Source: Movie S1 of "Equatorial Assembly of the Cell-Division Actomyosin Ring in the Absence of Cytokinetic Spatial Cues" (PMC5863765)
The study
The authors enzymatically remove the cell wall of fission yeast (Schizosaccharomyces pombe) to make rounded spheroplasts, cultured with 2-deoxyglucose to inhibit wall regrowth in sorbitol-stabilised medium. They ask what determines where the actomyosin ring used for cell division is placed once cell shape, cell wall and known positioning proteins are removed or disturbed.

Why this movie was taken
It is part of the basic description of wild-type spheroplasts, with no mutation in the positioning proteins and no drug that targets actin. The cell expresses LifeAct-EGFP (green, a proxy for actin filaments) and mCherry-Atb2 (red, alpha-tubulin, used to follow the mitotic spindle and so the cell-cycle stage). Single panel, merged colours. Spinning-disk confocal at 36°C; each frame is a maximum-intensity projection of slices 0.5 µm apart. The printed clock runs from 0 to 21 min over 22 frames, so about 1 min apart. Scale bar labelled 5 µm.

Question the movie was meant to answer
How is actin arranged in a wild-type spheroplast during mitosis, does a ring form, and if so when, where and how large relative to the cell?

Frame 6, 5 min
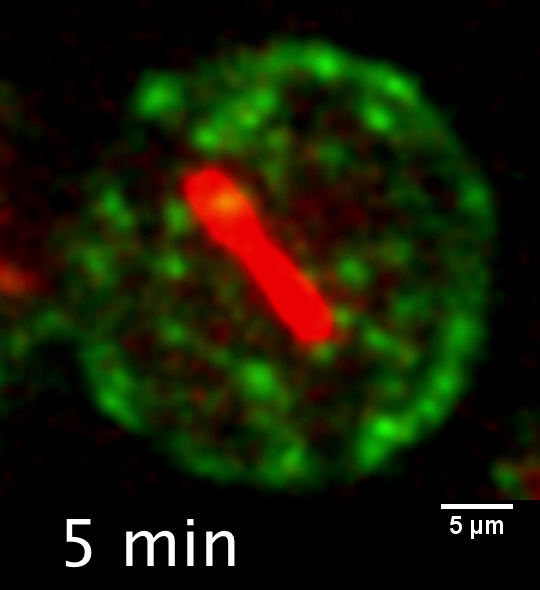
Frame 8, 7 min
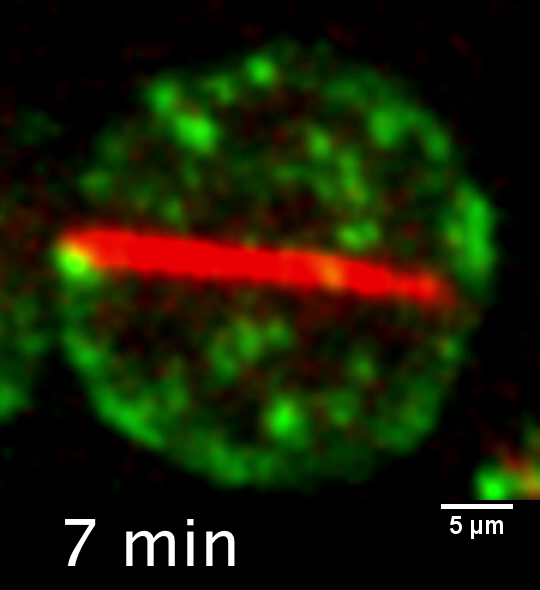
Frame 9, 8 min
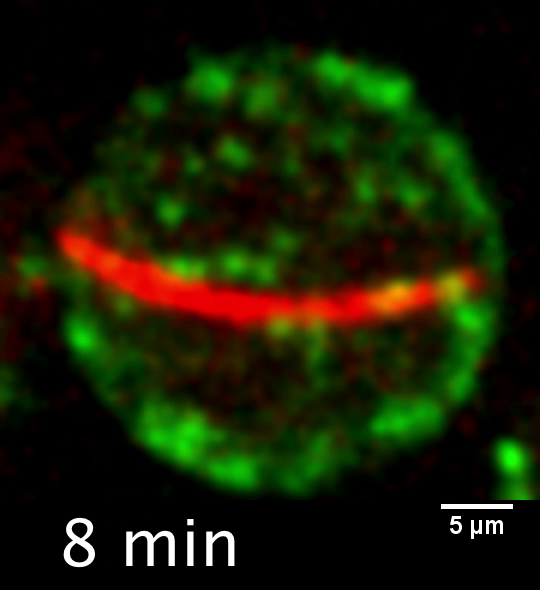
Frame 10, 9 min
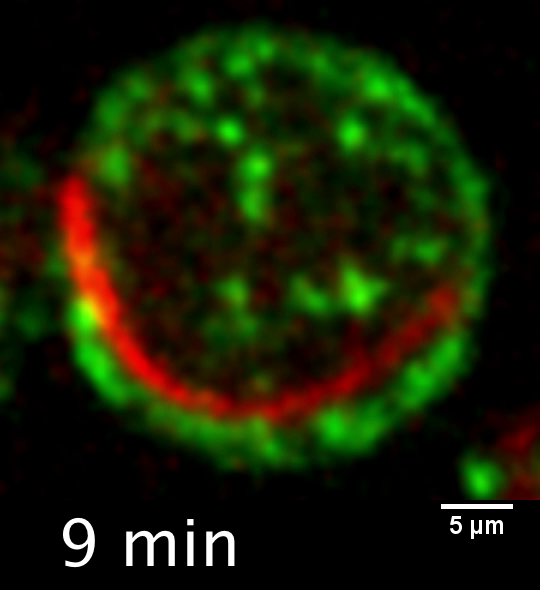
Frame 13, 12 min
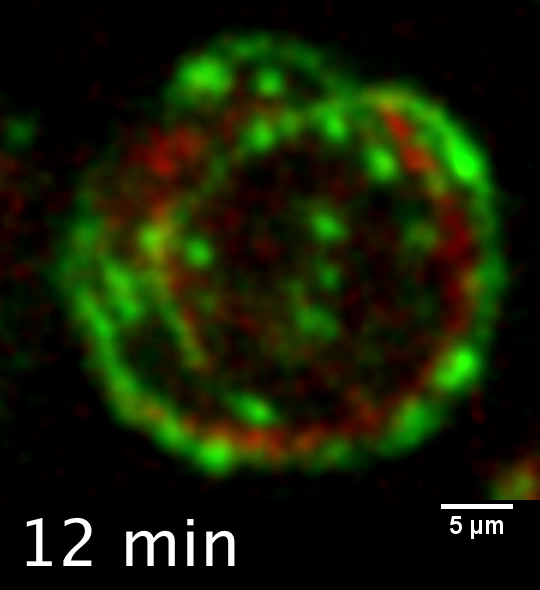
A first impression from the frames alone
Anaphase spindle outgrows the cell and wraps around the inner cortex without a stall. Seen: the tubulin bundle is about one cell diameter long at 8 min and already bowed, about 1.3 diameters at 9 min, about 1.7 at 10 min and nearly two at 11 min, following up to two-thirds of the outline as one smooth curve. The round outline barely changes. Established: in walled cells anaphase B is driven by midzone sliding. Inference: sliding is not shut off by pole contact or compressive load, so final length may be set by a timer or by running out of overlap rather than by cell size. The cortex would support the bent bundle and prevent sharp buckling. Tilt levelling into the projection could inflate some early growth, but not a contour longer than the diameter.

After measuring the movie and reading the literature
Dividing yeast spindle outgrows its rounded cell
In a yeast cell rounded up by removing its wall, the spindle that separates the chromosomes keeps lengthening after both ends reach the cell edge and curls round the inside of the cell to nearly two cell diameters, which was seen fully in 2 of 6 cells examined.

What could not be tested comes first: there is no pole marker, no midzone marker, no 3D data and no series of cell sizes, so the cause of the final spindle length is open.

A fission yeast spindle normally elongates inside a long rod. Here the wall is gone and the cell is a ball. Both spindle ends reach the edge, the spindle bows, then lies along the inside of the cell as one curve. Traced length is 0.91, 0.97, 1.29, 1.77 and 1.97 cell diameters in frames 8 to 12, while the fitted diameter stays at 436-445 px. Projection can shorten a line but cannot make it longer than the cell is wide. Two cautions: the right arm is dim, so automatic tracing gave as little as 1.13 diameters at frame 12, and projected growth nearly paused for one interval at first contact. 'No lasting stall' is the fair wording.

The movie's labels mislead. Figure 1B is the same cell and makes it about 5.6 um wide, not 30; the movie was enlarged about five-fold and its bar was not. Figure times match frames at two minutes each, and the 24-minute panel is missing from the movie. Corrected, the spindle grows at about 0.8 um/min to about 12 um, an ordinary final length for this yeast from established knowledge. The spindle is then not unusually long; the cell is unusually short for its volume. That is inference.

The full wrap is seen in 2 of 6 cells: this one and the control-treated mutant in mmc5 (about 1.9 diameters). A swinholide cell reaches about 1.2 diameters and a compressed cell about 1.06, both with sharp turns, so smooth support by the cortex is not general. The mmc3 spindle reaches about 0.9 and is tilted; the second swinholide cell stays almost straight. These weigh against a fixed final length, although tilt and breakage shorten some of them.

Seen, in two cells: elongation continues well after the ends meet the edge. Inferred: it is ordinary anaphase B and the arc ends are the poles. Untested: timer, overlap loss, volume or component supply as the control. The nearest paper opened, PMC6391065, shows that spindle length and speed scale with cell size in rods; what is left is the spheroplast case, where volume is kept but length is lost.

The source paper pictures the curved spindle in Figures 1B, 2 and 3 but the passages read do not discuss it. Searches found no paper measuring it. It is real and pictured, and largely expected once the scale is corrected.

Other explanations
1. Tilt levelling into the projection: likely contributes in frames 7-9, cannot make a contour twice the diameter; likelihood as main cause under 0.05.
2. Part of the arc is microtubules growing beyond the poles along the cortex: right arm dim in frames 11-12 (57-69 units against 81-193 on the left) and separate fibres in frames 13-14. Against: continuity with frames 8-10 and steady signal to frame 11. Likelihood of a substantial contribution at frames 11-12 about 0.2; frame 10 (1.29 D) is hardly affected. Not testable without a pole marker.
3. Two overlapping or broken bundles: one unbranched line to frame 11; about 0.05 in the main cell. The compressed cell does appear to break.
4. The cortex prevents sharp buckling: smooth in 2 cells, sharp turns in 2 (swinholide, compressed). A smooth bend round the limb seen edge-on could also look sharp. Untested.
5. A 30 um cell with a 60 um spindle: excluded by Fig. 1B; a scale-bar error.

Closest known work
Nearest opened: PMC6391065 (passages): in walled S. pombe, final spindle length and anaphase B speed scale with cell size and mitosis duration is constant; without Klp9 speed is 0.3-0.5 um/min. Same: anaphase B length and speed in this yeast. Differs: rods, where volume and available length vary together. Left as new: a spindle continuing to about two cell diameters in a spheroplast, measured in 2 cells.
PMC5863765 (source, opened): pictures it without comment in the passages read.
PMC9018073, PMC8205488, PMC1993828: search openings only, not opened; sliding-growth coupling and nuclear shape under microtubule bundles.
Five searches found no paper measuring this; they cover open titles and abstracts only, so older protoplast work could be missed.

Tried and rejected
Automatic thresholded tracing failed on frames 11-12 (dim right arm); replaced by waypoint tracing, both values reported. A first whole-cell mask merged with the neighbouring cell; replaced by a circle fit. The power spectrum gave no clean enlargement factor, so scale comes from the figure and Methods. One script failed on a syntax error. Micrometre lengths in mmc3, mmc5 and mmc6 are unverified; length/diameter ratios are used. An earlier draft said growth after contact occurred in every movie with a spindle; withdrawn, because contact at both ends is not established in mmc3 and the swinholide small-ring cell shows no outgrowth.

